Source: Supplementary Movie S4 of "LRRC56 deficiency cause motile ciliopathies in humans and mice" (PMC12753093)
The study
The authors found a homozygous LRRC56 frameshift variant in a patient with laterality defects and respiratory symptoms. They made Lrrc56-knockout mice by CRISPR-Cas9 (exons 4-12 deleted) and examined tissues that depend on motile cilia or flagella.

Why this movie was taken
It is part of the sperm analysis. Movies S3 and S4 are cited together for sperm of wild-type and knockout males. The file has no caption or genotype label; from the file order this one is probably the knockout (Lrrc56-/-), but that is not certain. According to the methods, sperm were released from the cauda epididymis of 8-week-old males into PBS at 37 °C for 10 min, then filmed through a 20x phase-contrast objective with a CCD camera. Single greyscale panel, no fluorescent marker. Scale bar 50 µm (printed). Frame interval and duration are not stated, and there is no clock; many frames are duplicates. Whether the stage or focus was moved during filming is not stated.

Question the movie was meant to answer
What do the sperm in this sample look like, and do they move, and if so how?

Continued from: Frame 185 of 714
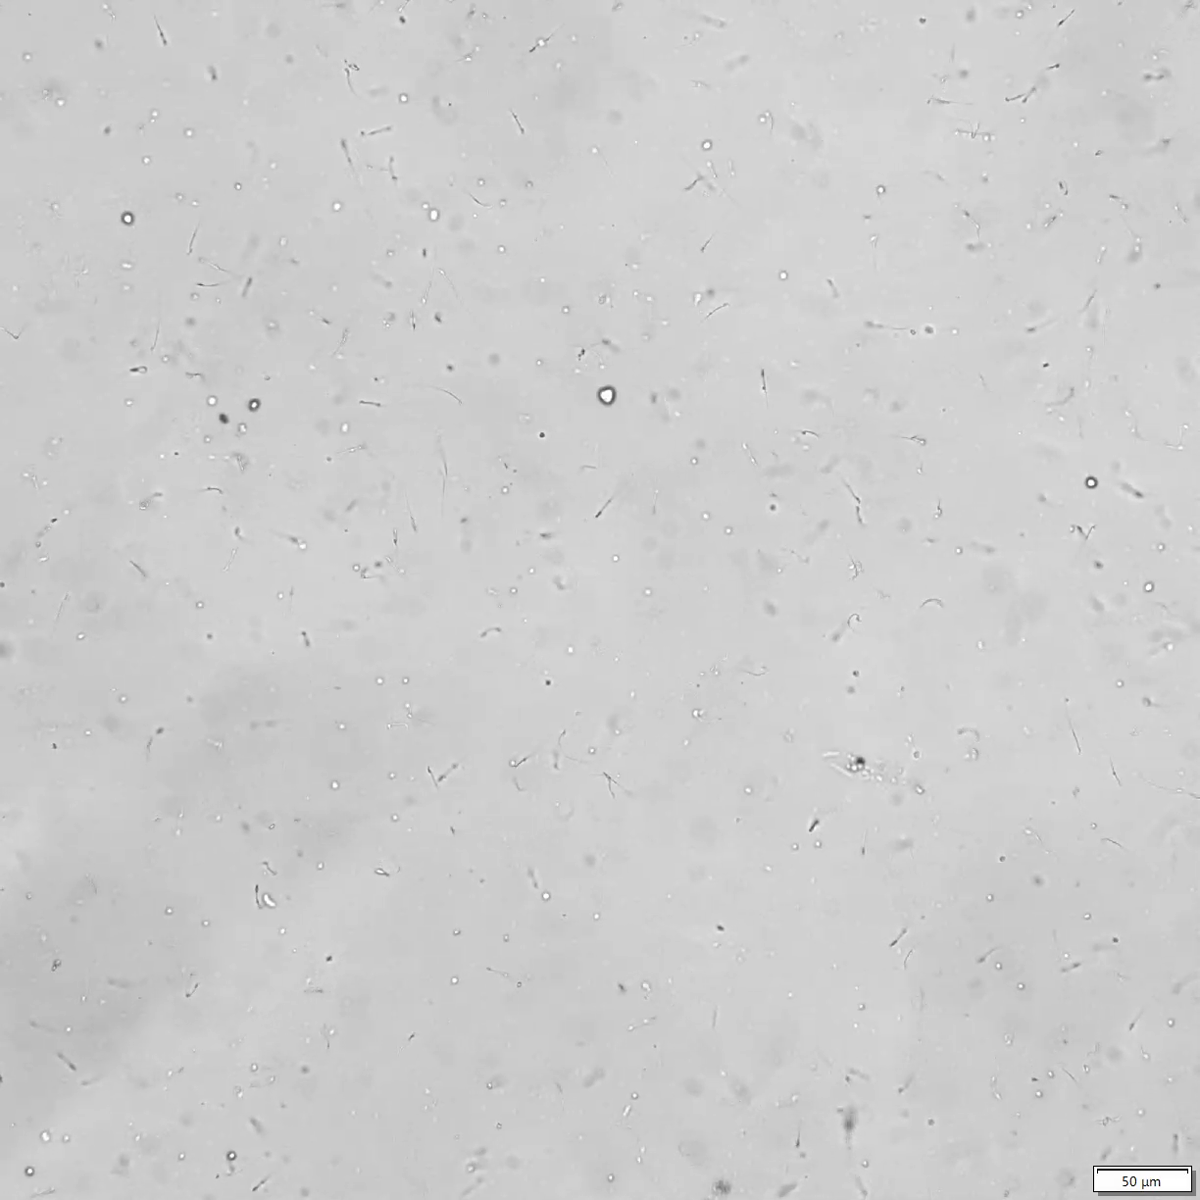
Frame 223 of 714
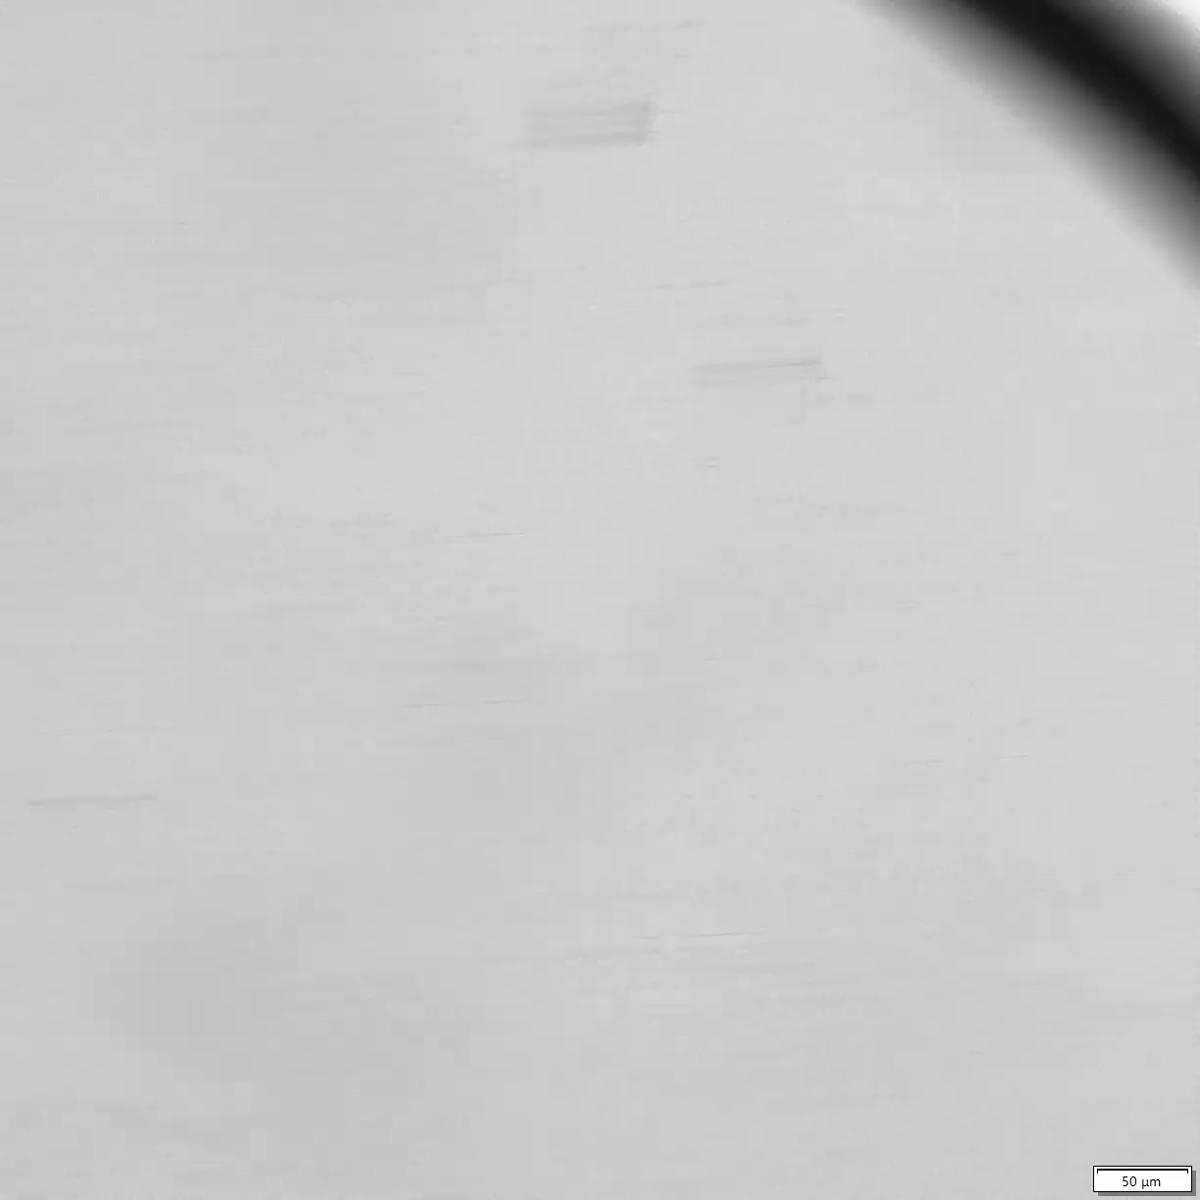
Most of these sperm keep their posture while a minority stay active in the short rest. The stage carried them about 200 µm, and the dark elongated sperm beside a ring-like round body, and the forked cell just below it, come to rest with nearly the same angle, shape and spacing as before, as cells without a propulsive wave or stuck to glass would. During the rest, 15-21% of about 80 distinct cells lost their pose within ten frames, against 2-5% of the bright bodies, so other flagella are bending or carrying their cells out of focus.

Two larger aggregates came into view. The darker one has sperm heads and slender tails projecting around a compact core; the other is a looser, branching mesh. They are probably agglutinated sperm, perhaps held by epididymal material. Their cores do not writhe, but a slender flagellum beside the looser one swings outward between views, so at least one sperm near its edge is probably alive.

Both aggregates are now swept together by about 200 µm as a dark curved edge, probably a drop or bubble rim, enters. Flagellar activity cannot be judged through this smear, and the apparent loss of cells is not real depletion.

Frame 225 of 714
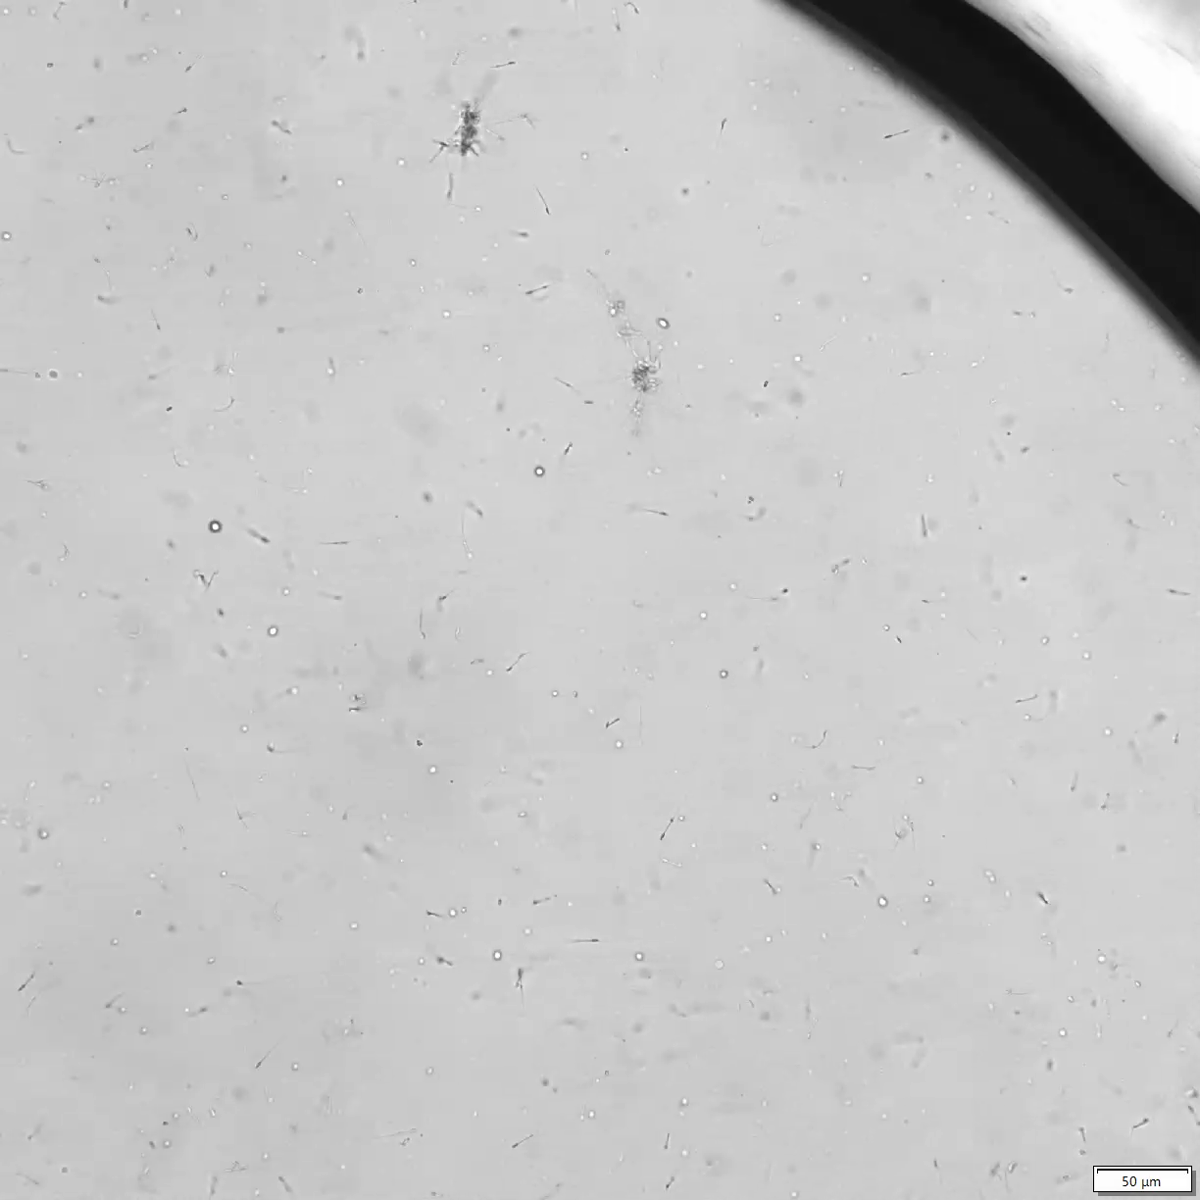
The stage is carrying these sperm passively again, and no swimming can be separated from that shift. As the field settles, both aggregates have moved about 60 µm in the same direction and kept their spacing, with the rim moving roughly alongside. The sperm, hidden by smear a moment ago, are sharp again at many angles, so none were lost. A single resting view cannot show whether they beat.

The aggregate nearer the rim's upper end resolves into a dark core with sperm projecting from it, heads and slender tails included, which strengthens the idea of agglutination. The other is looser and granular, perhaps mixed with epididymal material or cell remnants.

Faint threads, some without an obvious head, lie among the short dark cells. They could be low-contrast principal pieces or detached tails, so apparent shortness does not prove truncation.

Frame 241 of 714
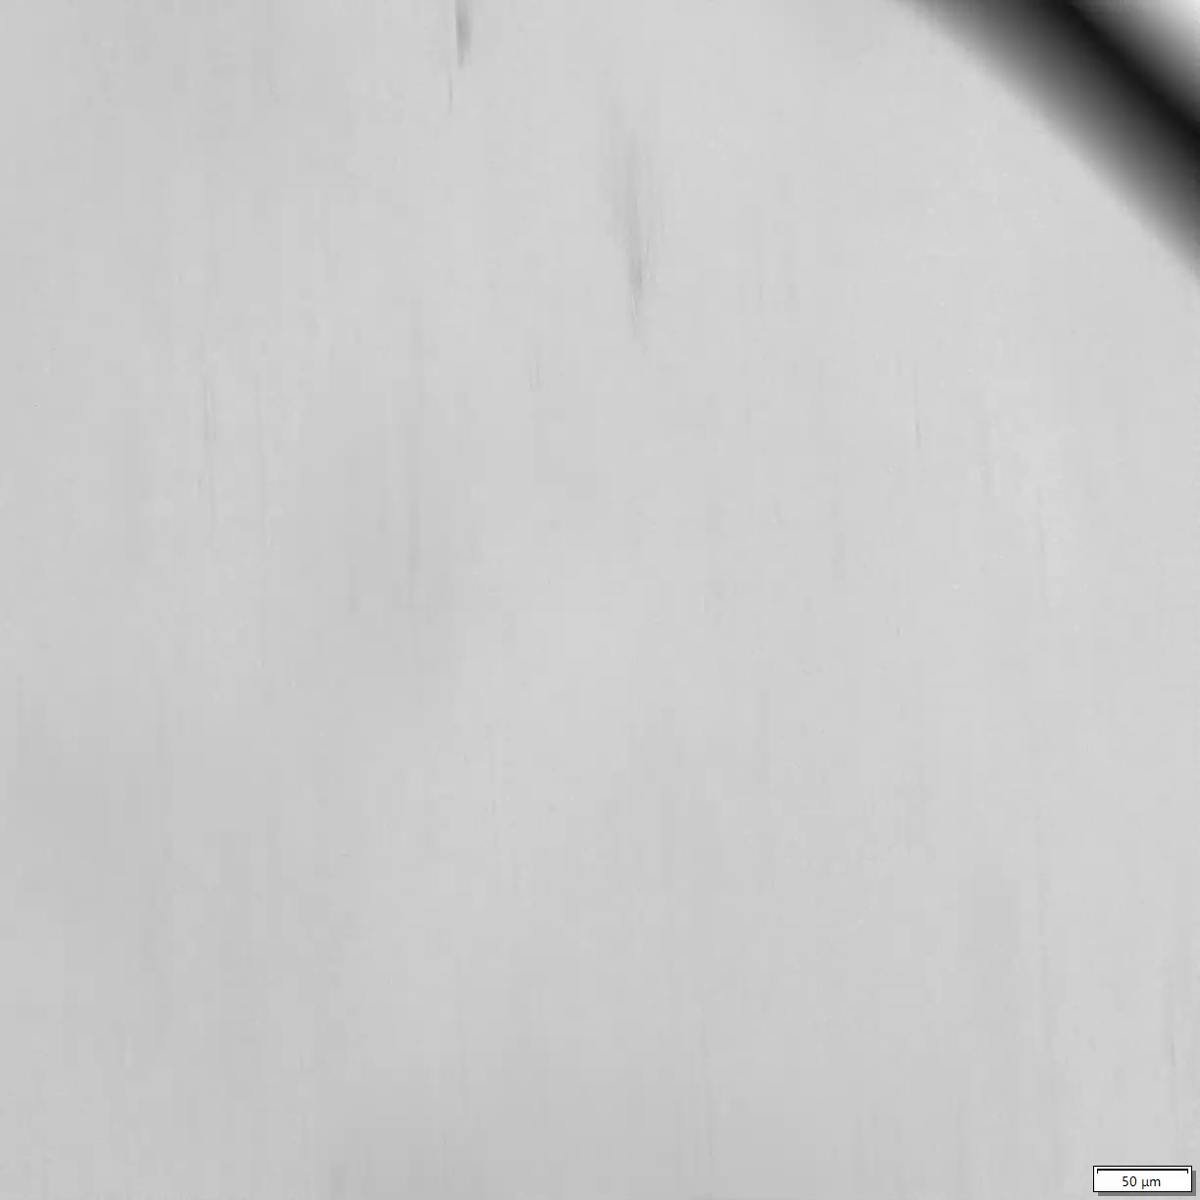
A minority of these sperm visibly move their flagella, roll or change place in this short rest, while most hold the same position and bend. Over ten frames, 12-20% of some 56 distinct cells lost their pose, against 1-4% of the small bright bodies, so neither drift nor a general focus change explains it. Near the rim, one curved cell sharpens and changes its bend in place, and another slender cell changes position and is then lost from view. Between the aggregates and the open field, a sperm advances about 12 µm past fixed neighbours. Farther out, a faint looped cell takes on a dark-headed, hooked form at the same spot.

These axonemes therefore retain dynein-driven bending, some in tethered cells and others in cells swimming or rolling through the focal plane. The rest is too short to follow a long track, and beat frequency cannot be read. The two aggregate cores and most of the sperm projecting from them stay still, so any live cells inside are not visibly pulling them about.

The stage then carries everything about 50 µm or more, and the smear hides flagellar activity.

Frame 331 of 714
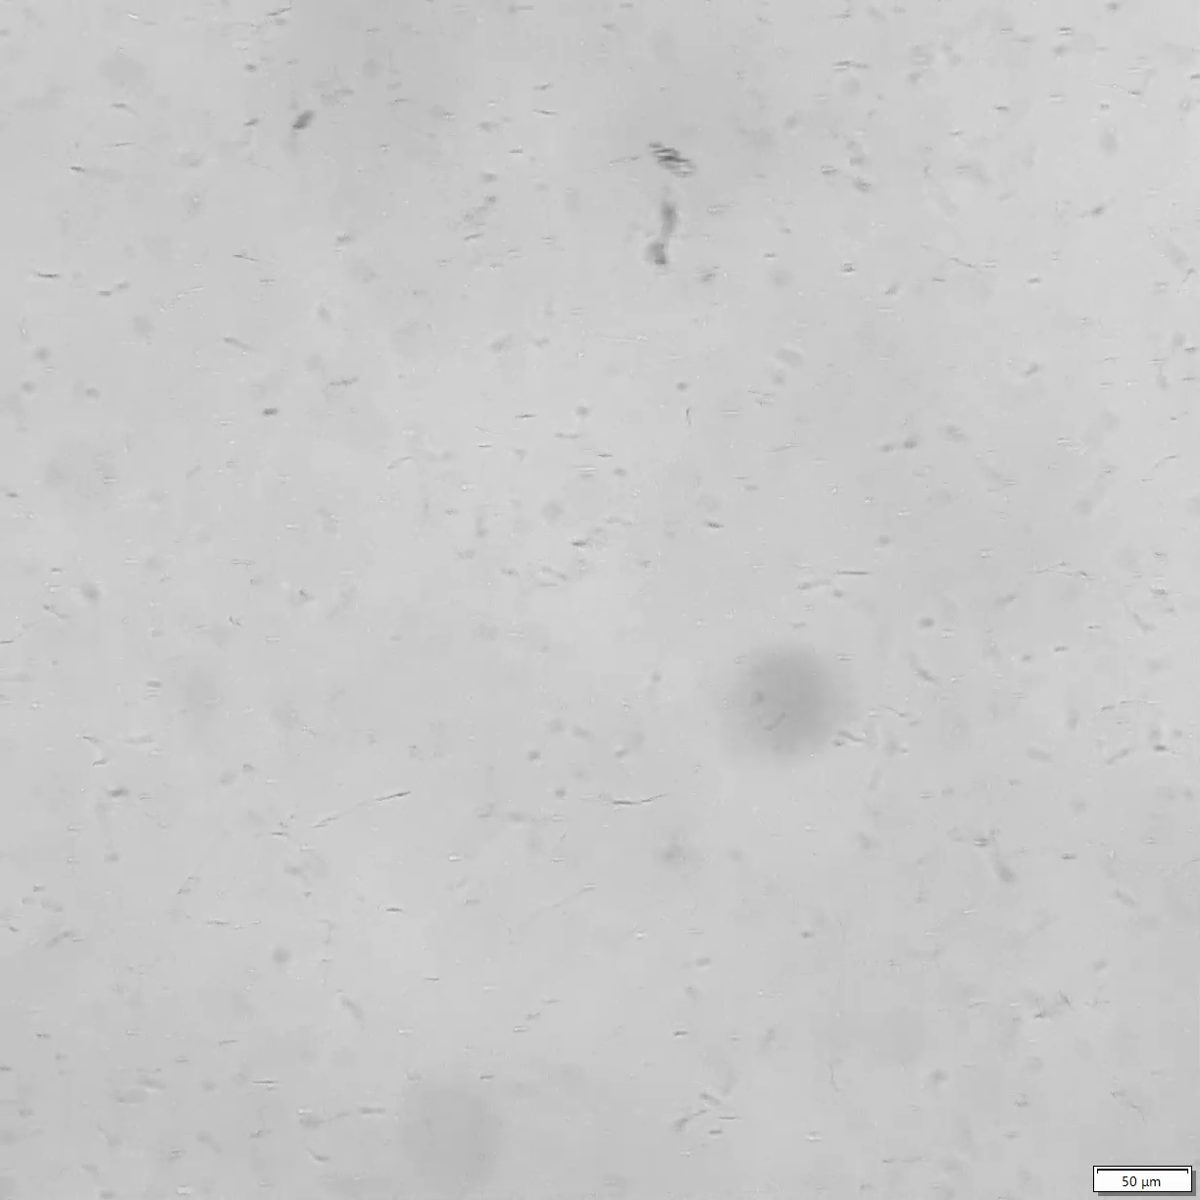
Many of these sperm keep still in a fresh region away from the rim, but active flagella are found in the rests here too. The stage has carried the population roughly 640 µm in several sweeps. Through one shift of roughly 150 µm, a kinked sperm beside a ring-like round body keeps nearly the same bend and spacing, as does a forked cell nearby, so those tails probably carry no propagating wave, through lost ATP, death or attachment.

Other cells behave differently. In rests of only about ten frames, 9-24% of the distinct cells lost their pose, against 0-8% of the small bright bodies. One sperm goes from bent to straight to kinked to doubled back over ten frames while a rod-like neighbour and a group of dark bodies stay fixed. Another, lying against a bright round body, straightens, pulls away from it and is gone. Repeated bending of one cell among still neighbours needs working dynein arms.

The new aggregates keep their outlines and spacing; the bright lobed one looks more like clustered vesicles or cell remnants than sperm. The horizontal streaks now come from another small stage shift and should not be read as rigid tails. One cell can be followed for about 50 µm along a faint tail, so low contrast probably explains part of the apparent shortness.

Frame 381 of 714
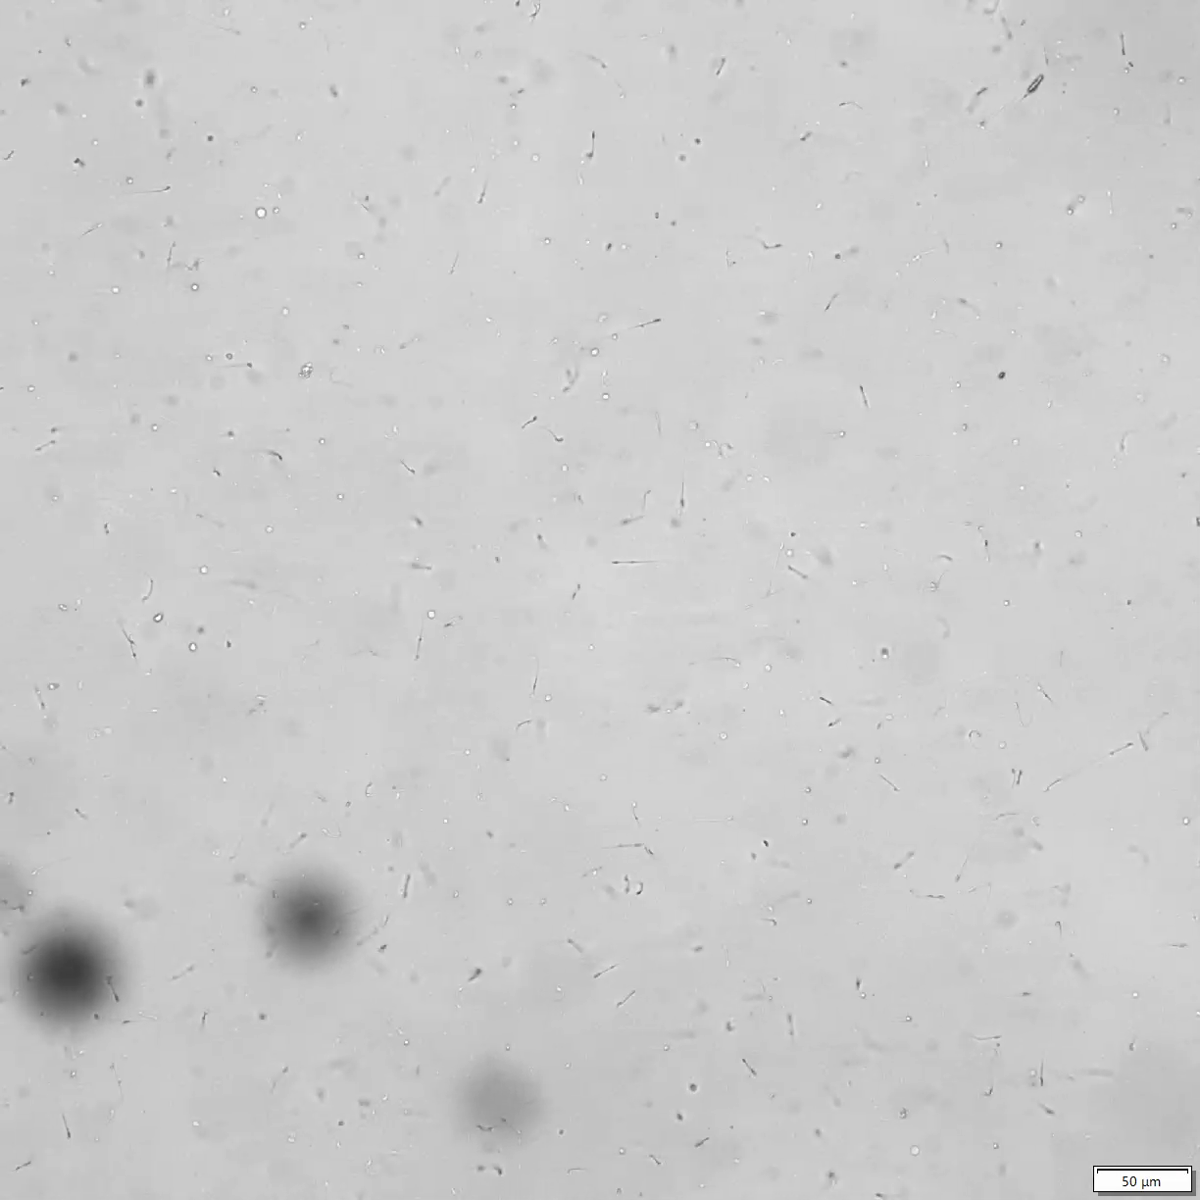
Some of these sperm move during the rest between two stage sweeps, although many hold exactly the same posture. The stage has carried the population by nearly 400 µm. Through the second sweep, of about 180 µm, three slanted sperm kept their angles and spacing, and a horizontal cell kept its place above a looped pair. Such cells are probably not propagating bends, through lost ATP, death or attachment to the glass.

In the rest itself, about 20% of some 70-90 distinct cells lost their pose within ten frames, against 3-10% of the bright bodies. One sperm is first faint, then curved round a fixed point, then straight with a dark head, a few micrometres from where it began, while a rod-like cell and a ring-like body beside it do not change. It is probably beating or rolling near the focal plane.

The sperm with the roughly 50 µm tail stayed nearly straight throughout. Now that it is sharp, dark segments appear near both ends of a faint line, so it could be one long cell or two aligned ones, and it is only weak evidence about tail length.

